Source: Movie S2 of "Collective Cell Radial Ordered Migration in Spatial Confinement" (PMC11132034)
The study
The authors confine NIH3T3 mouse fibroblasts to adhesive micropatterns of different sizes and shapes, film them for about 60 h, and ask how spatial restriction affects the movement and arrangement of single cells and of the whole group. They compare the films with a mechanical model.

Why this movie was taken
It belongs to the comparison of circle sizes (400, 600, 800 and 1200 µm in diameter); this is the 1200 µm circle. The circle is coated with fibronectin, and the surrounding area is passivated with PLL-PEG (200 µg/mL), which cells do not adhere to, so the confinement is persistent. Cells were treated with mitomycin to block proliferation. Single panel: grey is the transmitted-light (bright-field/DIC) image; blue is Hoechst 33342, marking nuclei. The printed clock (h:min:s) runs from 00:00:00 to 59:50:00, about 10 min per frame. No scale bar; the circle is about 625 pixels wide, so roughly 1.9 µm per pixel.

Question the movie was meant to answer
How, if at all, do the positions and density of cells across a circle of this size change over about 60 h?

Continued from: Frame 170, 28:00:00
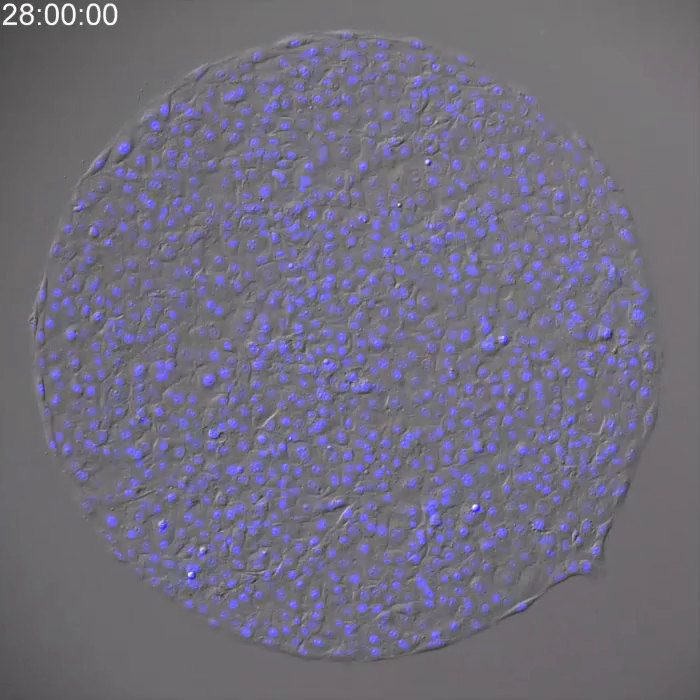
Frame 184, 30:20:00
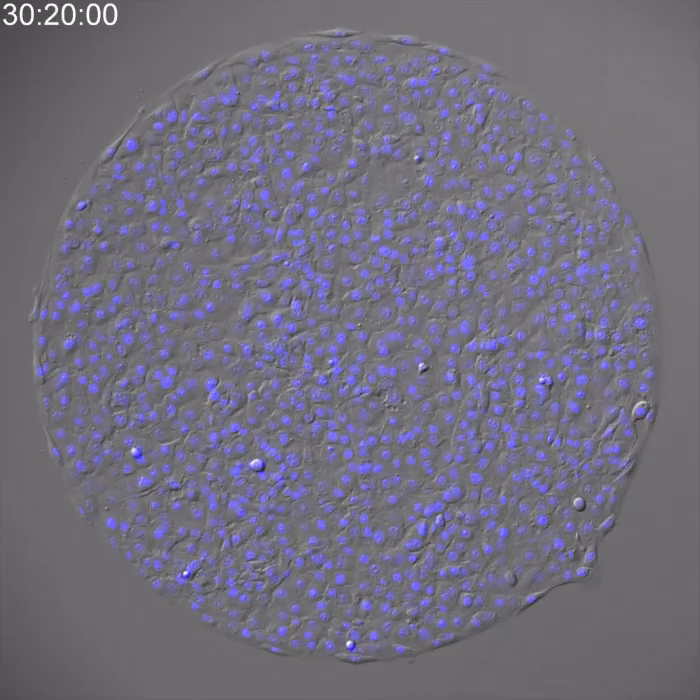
The fibroblasts beside the lower-right overhang are losing their grip one at a time, though the sheet is not peeling away. Several cells just inside that margin round up in turn: one near the bottom stays round from 28:20 to 29:20, two beside the tip from about 28:50, and others higher up by 29:30–30:00. Division cannot be excluded, but several have weak Hoechst signal and no clear daughters, and some turn irregular, so failing adhesion or death seems at least as likely. The overhanging tip is blunter by 30:20 and lies slightly farther in, about 30 µm beyond the circle.

Clearance continues: the long-lived compact cell in the lower right interior fades between 29:10 and 29:30, while new compact bodies persist right of centre from 28:20 and at the bottom from 29:30. A large round, Hoechst-positive cell newly seen at lower left could be entering mitosis.

In the lower interior, one short oblique group holds together throughout, outlasting many earlier bundles. The interior remains patchy, while the outermost 30 µm still holds nuclei at about half the interior density.

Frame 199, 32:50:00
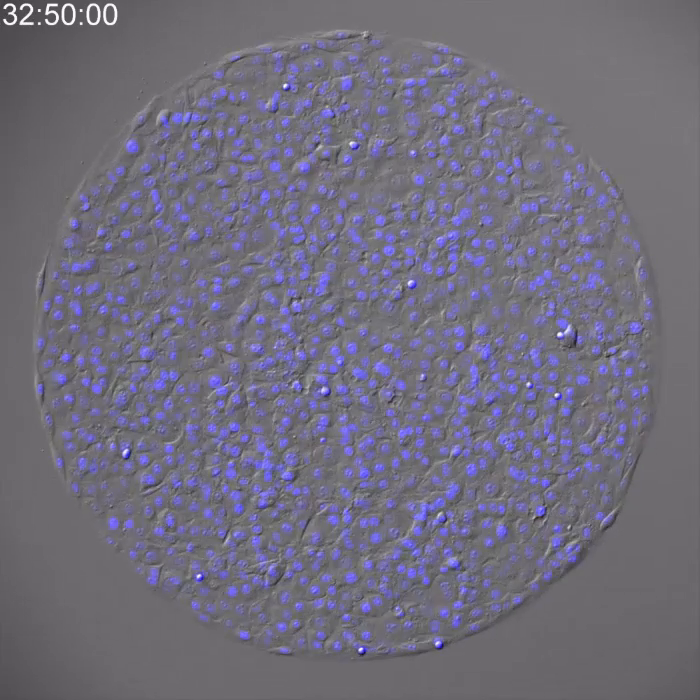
The fibroblasts' lower-right margin returns abruptly to the circular rim. The overhanging tip is still present at 32:00 but gone by 32:30, leaving cells packed along a smooth edge. Its last adhesion beyond the fibronectin probably failed, letting actomyosin tension pull the overhang in within about half an hour. PLL-PEG thus confines even cells that briefly cross it.

Near that margin, one rounded cell shrinks, trails a thin stalk at 31:30 and is indistinct by 32:30, so respreading or detachment is possible. The large lower-left cell stays round to about 31:20, elongates into a probable pair at 31:30, then flattens, consistent with division.

Dying cells accumulate: an irregular one at right becomes two compact, Hoechst-bright bodies that drift apart, probably apoptotic fragments, and another irregular cell persists farther right from 31:30, with a compact bright body touching it by 32:20. The compact cell right of centre shrinks and fades, suggesting clearance. The thinned rim persists, with nuclei in the outermost 30 µm about half as dense as inside.

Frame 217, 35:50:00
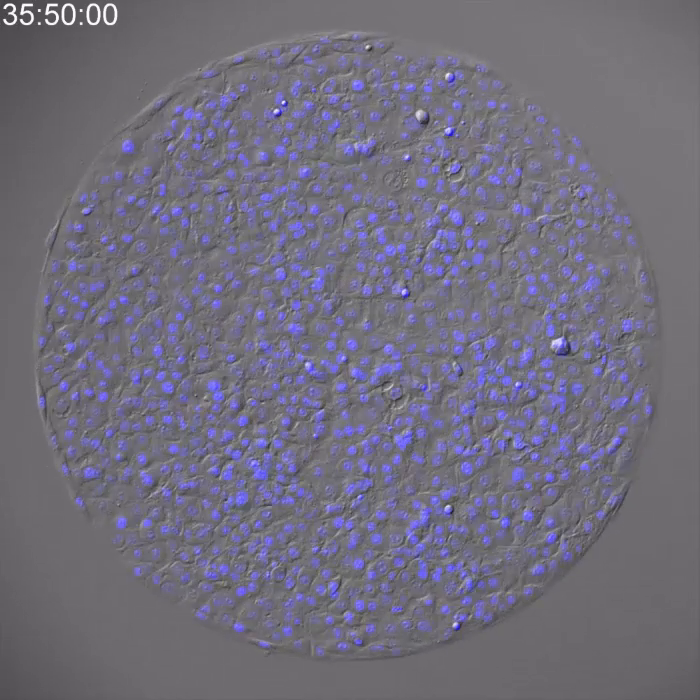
The fibroblasts lose cells to death without lasting holes, while a few fill with vacuoles. At lower right, a cell with an intact, round nucleus becomes ringed by clear vacuoles that enlarge until about 34:40; by 35:00 they have vanished while the nucleus stays. Fluid-filled compartments probably burst, fused with the surface or drained, so this cell is stressed but not a dead body being digested. Right of centre, another cell's small vacuoles give way to fewer, larger ones, perhaps by fusion.

Clearance is uneven. Of the two probable apoptotic fragments at the right, one is indistinct by 33:50 and the other dims. A compact bright body beside the raised cell farther right overlaps it by 33:20 and is no longer separate by 34:20, so it may have been engulfed; that angular, Hoechst-bright cell persists.

In the lower interior, a cell rounded at 33:50 elongates by 34:20 and is indistinct by 34:50; division is possible, but I see no clear daughters. Another, left of the upper centre, is round at 34:20, smaller and refractile at 34:50, then gone, which suits death or detachment as well as division.

Interior cells stay mostly compact, while spindles still line the lower-right rim. Nuclei in the outermost 30 µm are now about 40% as dense as inside.

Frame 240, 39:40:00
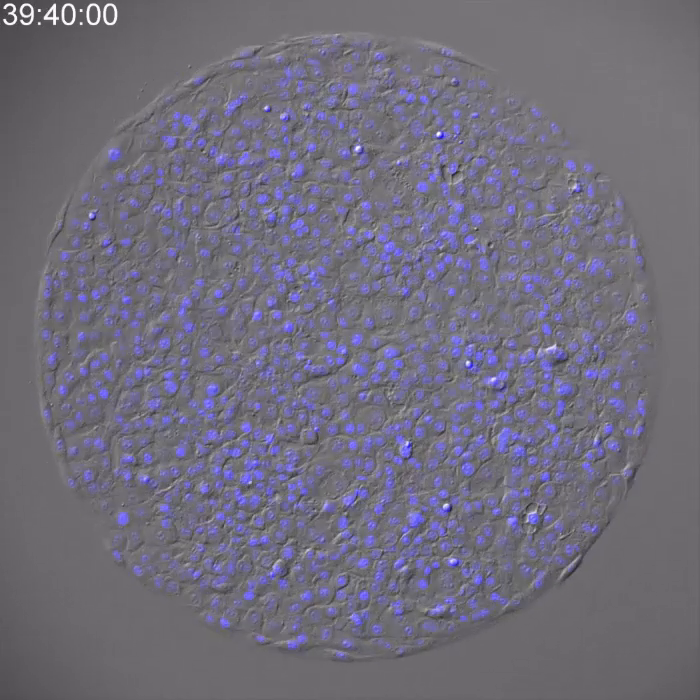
The fibroblasts keep shedding dying cells while the layer stays closed and its rim thins further. Near the bottom, a compact Hoechst-bright body lasts to 37:50 and is gone by 38:20. New compact, Hoechst-bright bodies right of centre persist from 38:20, so death continues alongside removal. The angular cell at the right changes shape from 37:10 and looks lower and irregular by 39:40, so collapse, engulfment or partial respreading is possible.

Vacuolation proves reversible and repeated. The lower-right cell, whose vacuoles had vanished, is filling again by 36:40 and carries large ones around the same intact nucleus at 39:40. In the lower interior, another vacuolated cell is clear by 37:50, opens into a ring at 38:20 and loses its outline by 39:40, probably emptying in the same way.

One round cell near the bottom keeps that form from 37:50 to 39:00 and is gone by 39:40 without visible daughters, leaving delayed mitosis or detachment open.

Spindles still follow the upper-left rim, and the lower-right strand shortens, while interior cells remain compact. Nuclei in the outermost 30 µm are under 40% as dense as inside, and the next 60–90 µm has begun to thin too. Cells now move only about 4 µm in an hour, so this shift is slow and cumulative.

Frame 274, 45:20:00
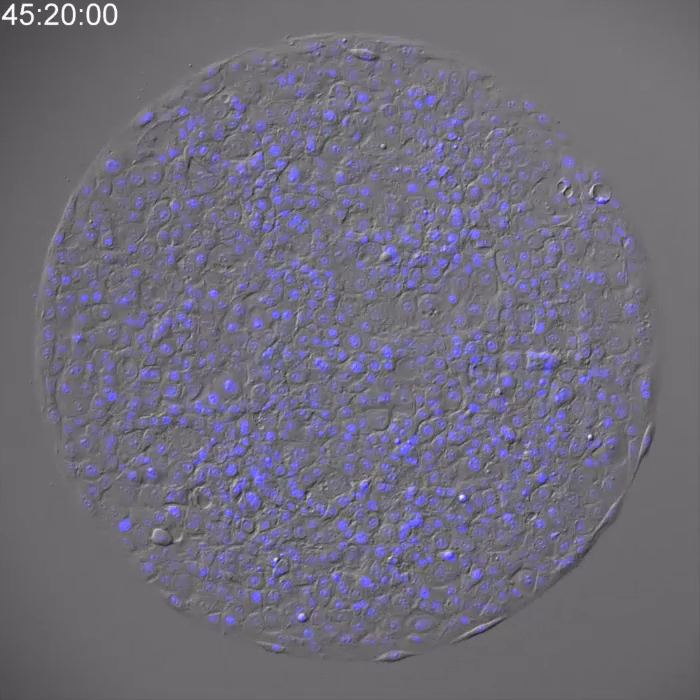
The fibroblasts are sorting more visibly by position: interior cells remain compact and variously oriented, while those at the lower-right and bottom rim draw out into long spindles along the edge. By 45:20 these form a chain of distinct slender cells, probably because protrusion succeeds only along the fibronectin. Density follows the same division. Nuclei in the outermost 30 µm are about a quarter as dense as inside, and the next 60–90 µm is also thinner, while the interior has kept its numbers. Few, widely spread cells therefore cover the rim.

Clearance is uneven. The compact bodies right of centre and in the upper interior fade or disappear by about 41:30, whereas two Hoechst-bright bodies in the lower interior persist, and another appears near the bottom by 42:30. At the upper-right rim, two cells become vacuolated; by 42:30 one holds a single large vacuole that presses its nucleus into a bright crescent, so fluid is accumulating inside a cell whose chromatin is still in place. The angular cell at the right loses relief, favouring collapse or respreading.

Near the centre, a raised cell becomes fully round by 42:30, stays so to 43:30, then loses its outline without clear daughters, so delayed mitosis or detachment is possible. A large cell newly rounded at lower left is equally unresolved.

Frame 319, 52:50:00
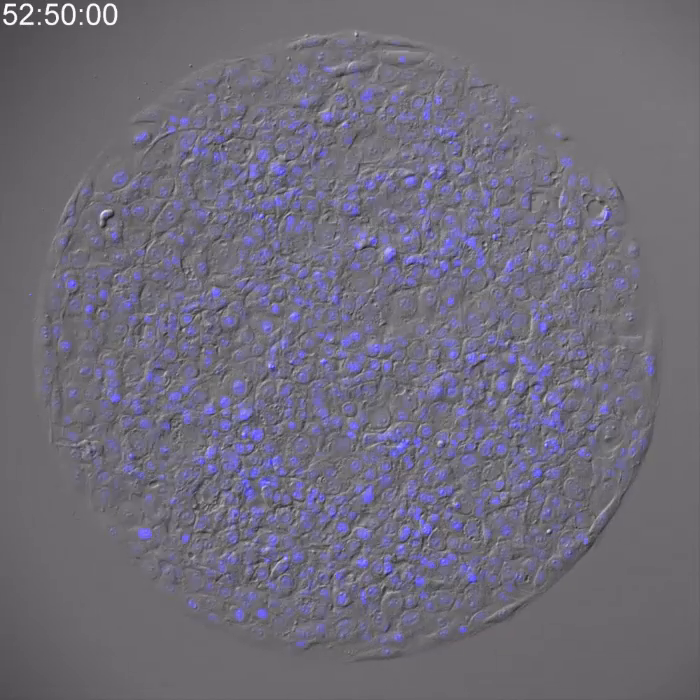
The fibroblasts now align along more of the boundary. Long spindles follow the top and upper-left rim as well as the lower right, where the chain of distinct cells becomes a smoother strand. Interior cells remain compact and variously oriented, so the fixed edge cue for direction probably still reaches only a few cells inward. The thinning reaches farther: nuclei in the outermost 30 µm are about a fifth as dense as in the interior, and the next 30 µm about 60% as dense. Dim nuclei at the rim still count, so uneven Hoechst does not explain this away.

Death and clearance continue without lasting holes. A compact body in the lower interior, present by 47:50, shrinks and fades by 52:50. At the left rim, a cell round at 51:30 gives way to a granular cluster, suggesting blebbing death, and a bent refractile body appears in the upper left. The large vacuole in the upper-right rim cell swells until about 51:00, its nucleus still a crescent on the wall, then partly collapses, supporting stress.

A lower-interior cell is raised at 46:30, round at 47:50 and gone by 49:10 without clear daughters, so division or detachment is possible.

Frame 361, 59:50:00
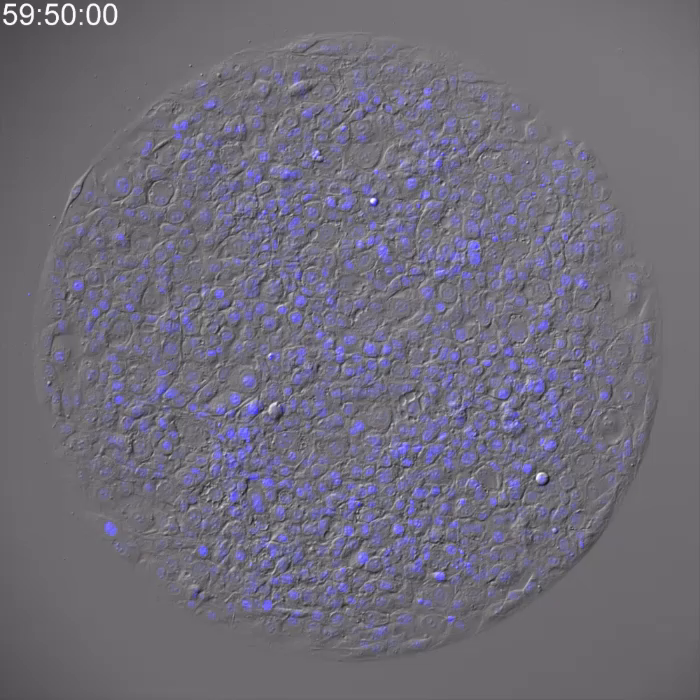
The fibroblasts finish as a closed, crowded layer whose nuclei have largely left the rim, with edge order that persists while its members change. The outermost 30 µm now holds nuclei at about 15% of the interior density, and the next 90 µm at about two-thirds, although flat cell margins still reach the circle. This is the end of a gradual shift that began near 18 hours; interior density is only about a tenth higher than at 10 hours, so inward movement and loss near the edge probably both contribute.

The lower-right strand opens into separate slender cells, while a thin, taut strand forms at the upper left from about 56:20. Movement is now slow, about 3 µm per hour for a typical nucleus, but exceptions remain: at the lower left, a Hoechst-bright nucleus advances about 65 µm toward the rim over roughly six hours, against the average drift.

Turnover continues too: a round cell left of centre at 55:10 is gone by 56:20, and another at the lower right stays round from 58:40, without visible daughters. Several interior cells show large, smooth round outlines. Most contain broad, faint Hoechst signal and small internal spots, as enlarged nuclei with nucleoli would; the largest, in the lower interior, has almost none and may be a vacuole.

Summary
NIH3T3 fibroblasts grip the fibronectin disc and crawl by probable cycles of protrusion and contraction; PLL-PEG denies them footing outside. They begin as a patchy but radially even layer reaching the rim (00:00). From about 04:10, spindle cells align with neighbours, but interior bundles mostly dissolve within an hour or so (10:10). Movement peaks near 14 µm per hour at 06:00–09:00, falls to 8–9 by 21:20, when the interior is compact and variously oriented, and to about 3 at the end. Rim cells keep reforming edge-parallel strands, as 3T3 cells do on other circles (PMC8478414), but this cue reaches only a few cells inward. At the lower right, a tip overhangs the PLL-PEG from about 24:30 and snaps back between 32:00 and 32:30, suggesting actomyosin tension overcame its adhesions. Cells die and divide occasionally while interior gaps refill. From about 18 hours the rim steadily loses nuclei, until a few flat, widely spread cells cover it.

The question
Density becomes lower at the edge, gradually, without forming a single central cluster. Nuclei are even from centre to edge at 00:00 and 10:10 (9–10 per 10,000 µm²). The outermost 30 µm then falls to about 75% of interior density at 18:40, 50% by 25:30–32:50, 25% at 45:20 and 15% at 59:50; by the end thinning reaches about 120 µm inward. The interior rises only about a tenth above its 10-hour value and the total changes little until late, so net inward movement of about 1 µm per hour and some loss near the edge probably both contribute. Faint nuclei were counted, although overlapping ones may be missed. In the companion 400 µm movie, nuclei have vacated almost the whole outer tenth by about 40 h and are nearly twice as dense in the middle as on average. The larger disc shows a similar inward bias as an edge effect too narrow to crowd its centre.

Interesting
First, some cells apparently divide despite mitomycin: rounding, pairing and spreading recur from about 05:00, including 15:20–16:10 near the centre, and probably 31:30. Cells may have escaped damage or passed the checkpoint. Fairly confident; mitomycin-treated epithelial cells also keep a low division rate for hours (PMC5990758). EdU, phospho-histone H3 and untreated controls would test it.

Second, many interior cells at 59:50 have unusually large, round outlines. Most hold broad, weak Hoechst signal with nucleolus-like spots, so they are probably enlarged nuclei after growth or DNA replication without division; mitomycin can push fibroblasts into senescence (PMC7310836). A few lack signal and may be vacuoles. A nuclear-envelope label, DNA-content measurement and senescence staining would separate these.

Third, some cells fill with large vacuoles around intact nuclei. At the lower right, vacuoles grow until about 34:40, vanish by 35:00 and refill by 39:40 around the same nucleus; at the upper-right rim one vacuole presses the nucleus into a crescent from 42:30 and swells until about 51:00. Swollen macropinosomes, known in vacuolating cell death (PMC4329815), or swollen lysosomes could produce this. The vacuoles are clear, their origin is a guess; a fluid-phase dextran and a lysosome marker would test it.

